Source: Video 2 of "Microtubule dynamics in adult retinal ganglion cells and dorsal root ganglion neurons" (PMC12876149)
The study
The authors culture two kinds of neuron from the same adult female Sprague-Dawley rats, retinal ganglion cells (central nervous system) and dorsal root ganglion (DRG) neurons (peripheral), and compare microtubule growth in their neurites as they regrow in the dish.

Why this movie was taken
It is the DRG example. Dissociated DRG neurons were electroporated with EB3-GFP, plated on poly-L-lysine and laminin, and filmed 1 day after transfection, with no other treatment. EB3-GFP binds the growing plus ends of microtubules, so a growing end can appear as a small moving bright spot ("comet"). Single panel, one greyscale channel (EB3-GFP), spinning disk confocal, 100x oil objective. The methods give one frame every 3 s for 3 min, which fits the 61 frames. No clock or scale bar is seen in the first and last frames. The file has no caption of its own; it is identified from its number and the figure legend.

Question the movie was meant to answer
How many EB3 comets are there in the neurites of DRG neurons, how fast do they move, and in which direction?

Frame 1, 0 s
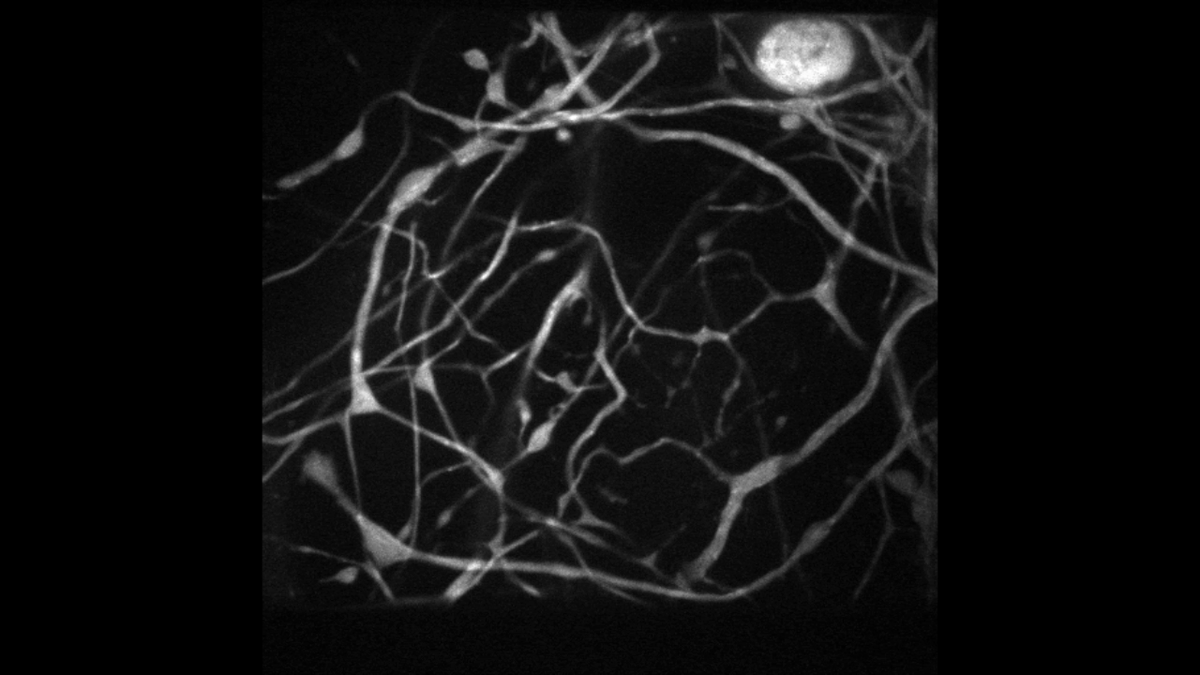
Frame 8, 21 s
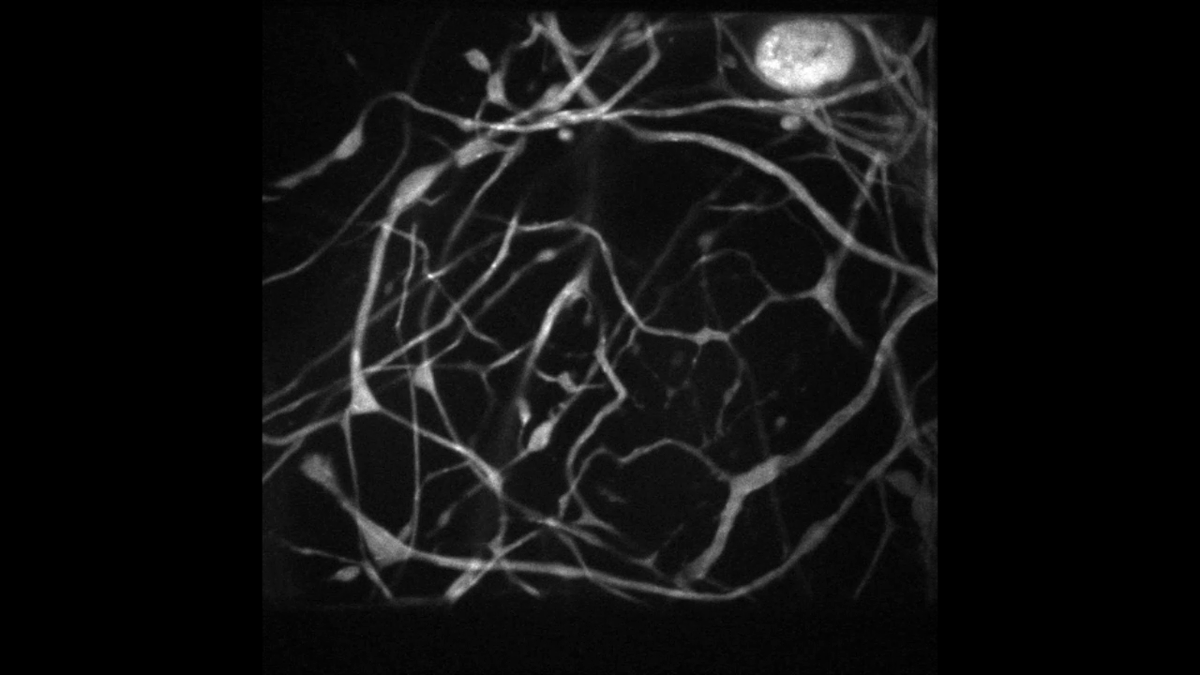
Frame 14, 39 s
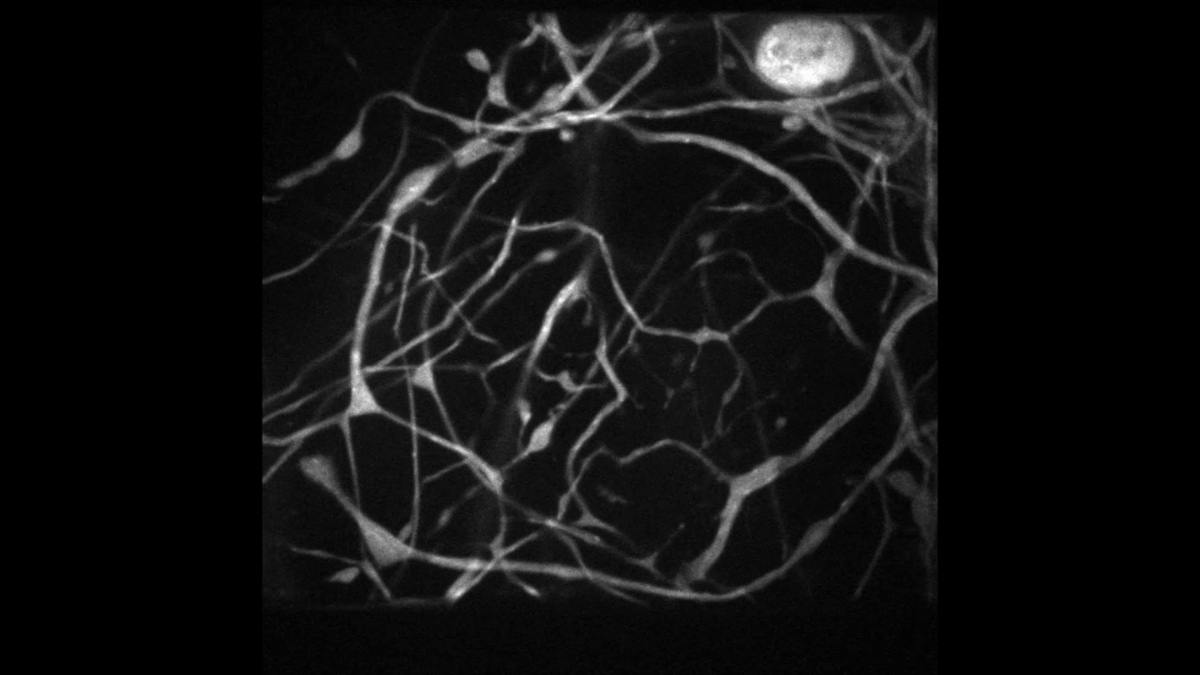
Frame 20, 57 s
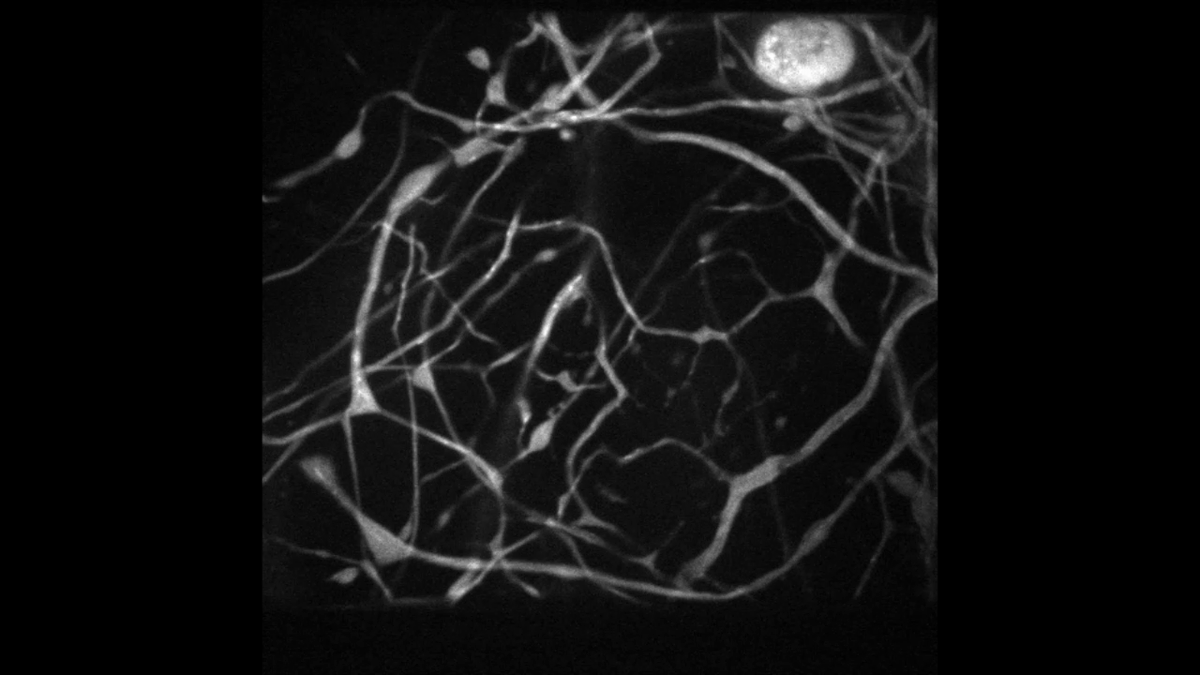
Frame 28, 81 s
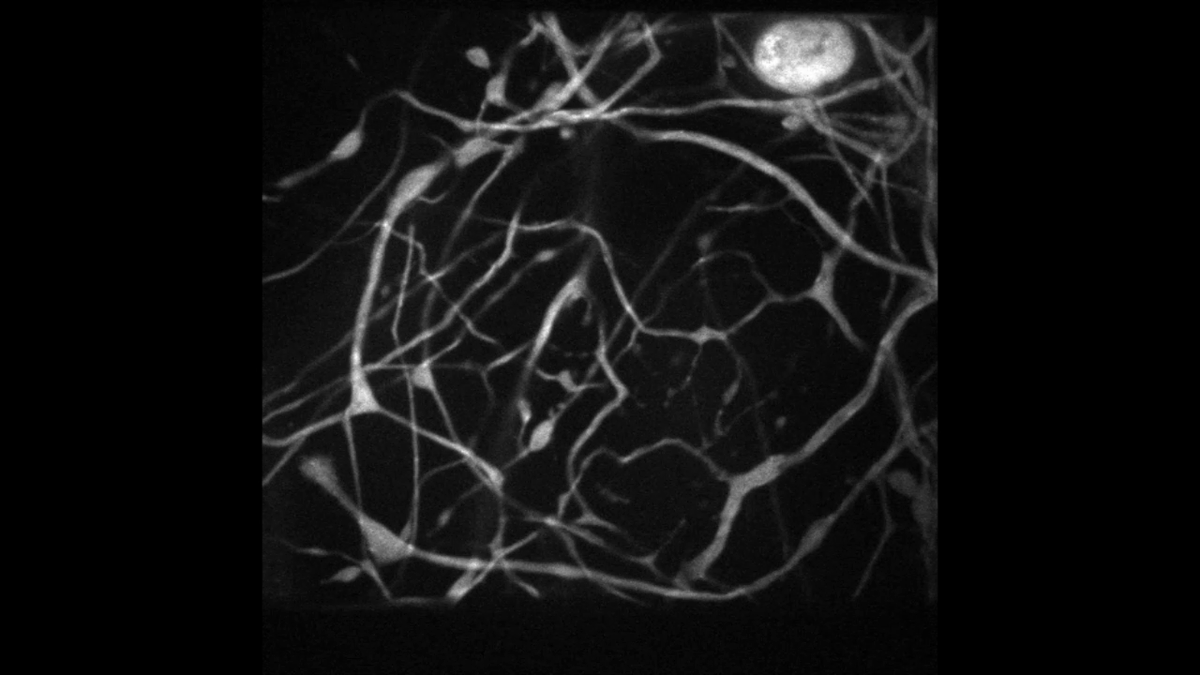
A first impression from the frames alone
Plus ends reach the swellings along the thin neurite and leave by the thick shaft, so polarity at the junction suggests a hairpin route or an inward-growing branch. Seen: successive EB3 comets in the thin neurite run toward the swellings (for example 12-21 s and 57-81 s), while comets in the large swelling and its shaft run away from that junction toward the triangular branch point. Known: a daughter branch of a plus-end-out axon should carry comets away from its parent. Inference: if the thin neurite is a branch of the swollen process, its array is reversed. If it is the parent, growth may pass through a hairpin and the swollen process is its continuation. If the two only touch, there is no paradox. The notes describe both flows but do not join them. The wiring at this junction sets the sign of polarity for a large part of the network.

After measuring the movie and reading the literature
Two neurite flows converge; no hairpin was seen
At one crossing in one culture dish movie, growing microtubule ends in a thin nerve fibre were seen to enter a small shared patch and not the neighbouring swellings, which send two of their own growing ends into the same patch, so the proposed U-turn or reversed branch is not needed, though the wiring itself cannot be proven from this movie.

The tests that would settle the wiring (membrane label, z-stack, tracing to a cell body) cannot be run on this single-label, single-plane movie. What follows concerns one junction in 180 s.

In regrowing axons the growing ends of microtubules normally point away from the cell body. The first reader saw growing ends in a thin neurite run toward two swellings, and growing ends in the large swelling and shaft run away, and proposed a hairpin or a reversed branch.

Both flows are real. In the upper thin neurite 8 of 8 tracks run toward the junction, and in the large swelling 15 of 15 run away from it. Both exceed a frame-shuffled null, as does the shaft (z=9.7, 7.7 and 5.9), with drift at most 0.2 pixel.

The join between them fails. On the continuous kymograph the reader asked for, streaks from the thin neurite stop at the junction (panel A). Of five thin-neurite tracks that reach it, four enter a small patch beside it, and none enters a swelling; the fifth was labelled as entering the connector, but frame by frame it is only at the mouth. The connector between the patch and the small swelling has two visible comets, and both run the other way, from swelling to patch; one can be followed from inside the swelling. In frames 34-36 a comet from each side meets in the patch.

The swellings have another candidate input. In a bridge from the upper-right bundle, 10 of 10 tracks head toward the small swelling (z=6.9). Against this, no track at the two stricter settings continues from the bridge into the swelling, and only one does at the loosest. Flow inside the small swelling is mixed (z=-1.2), and the lower thin neurite gives no direction. So the bridge as parent is inference, as is the separateness of the thin neurite. A merged ending of one cell remains possible. Neither needs a reversed array.

The paper shows this field in Figure 4B without a kymograph here, reports 98% anterograde comets in DRG neurons, and warns of complex overlapping trajectories. The nearest opened paper, on zebrafish sensory axons, finds the same plus-end-distal rule at 94-96% (PMC5397401). Only the local description is left as new.

Verdict: the two flows are right; that plus ends of the thin neurite reach the swellings is not seen in 0 of 5 followed comets; the hairpin or reversed-branch reading is not supported, though five and two comets cannot exclude a rare crossing. The result is ordinary.

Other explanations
1. Hairpin (thin neurite is parent, swollen process its continuation). For: thin and shaft directions alone fit; few comets were followed through the junction (5). Against: 0 of 5 enter a swelling and 2 of 2 connector comets oppose it. ~0.05.
2. Thin neurite is a reversed daughter of the swollen process. For: comets run toward the junction. Against: they go to the patch, not into the swelling; nothing shows the neurite starting there. ~0.07.
3. One cell's two processes merge at the patch. For: fluorescence looks continuous (connector minimum 86, background 17). Against: overlap or touch looks the same in one plane. Needs no reversed array. ~0.12.
4. Swellings fed by another process (for example the vertical neurite near (477,120-135), track f9-15) rather than the bridge. For: bridge-to-swelling tracks are lacking. Against: 10/10 bridge tracks head that way. ~0.05; also needs no hairpin.
5. Noise or drift. Against: shuffled nulls, drift <=0.2 px. <0.02 for the main flows.

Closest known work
PMC5397401 (opened, passages), the nearest: EB3-GFP in zebrafish sensory axons, 94% (central) and 96% (peripheral) anterograde; in Clstn-1 mutants, retrograde comets start mainly near growth cones and branch points. Same: plus ends point distally in sensory axons. Differs: embryo in vivo, mutant test.
PMC12876149 (source, opened): same movie, 98% anterograde, junction not analysed.
PMC7394546, PMC9550224, PMC6056669 (search openings only): general background.
Left as new: only the local description of two streams converging at one patch, which follows from the known rule. Six searches gave no paper on this, a limited search.

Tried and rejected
Hairpin-route kymograph: no crossing streak. The one automatic thin-to-connector track (f32-37) was inspected and does not enter the connector. Tracing the thin neurite back: no usable direction. Paired births of diverging comets in the small swelling: the members start at different places and times, so not claimed. Continuous bridge-to-large-swelling track: not found. Bridge direction at threshold 2.2 has 2 of 12 against. Video 6 frames 1-13 ignored (brightness step). No micrometre speeds: pixel size is not stated for the movie.

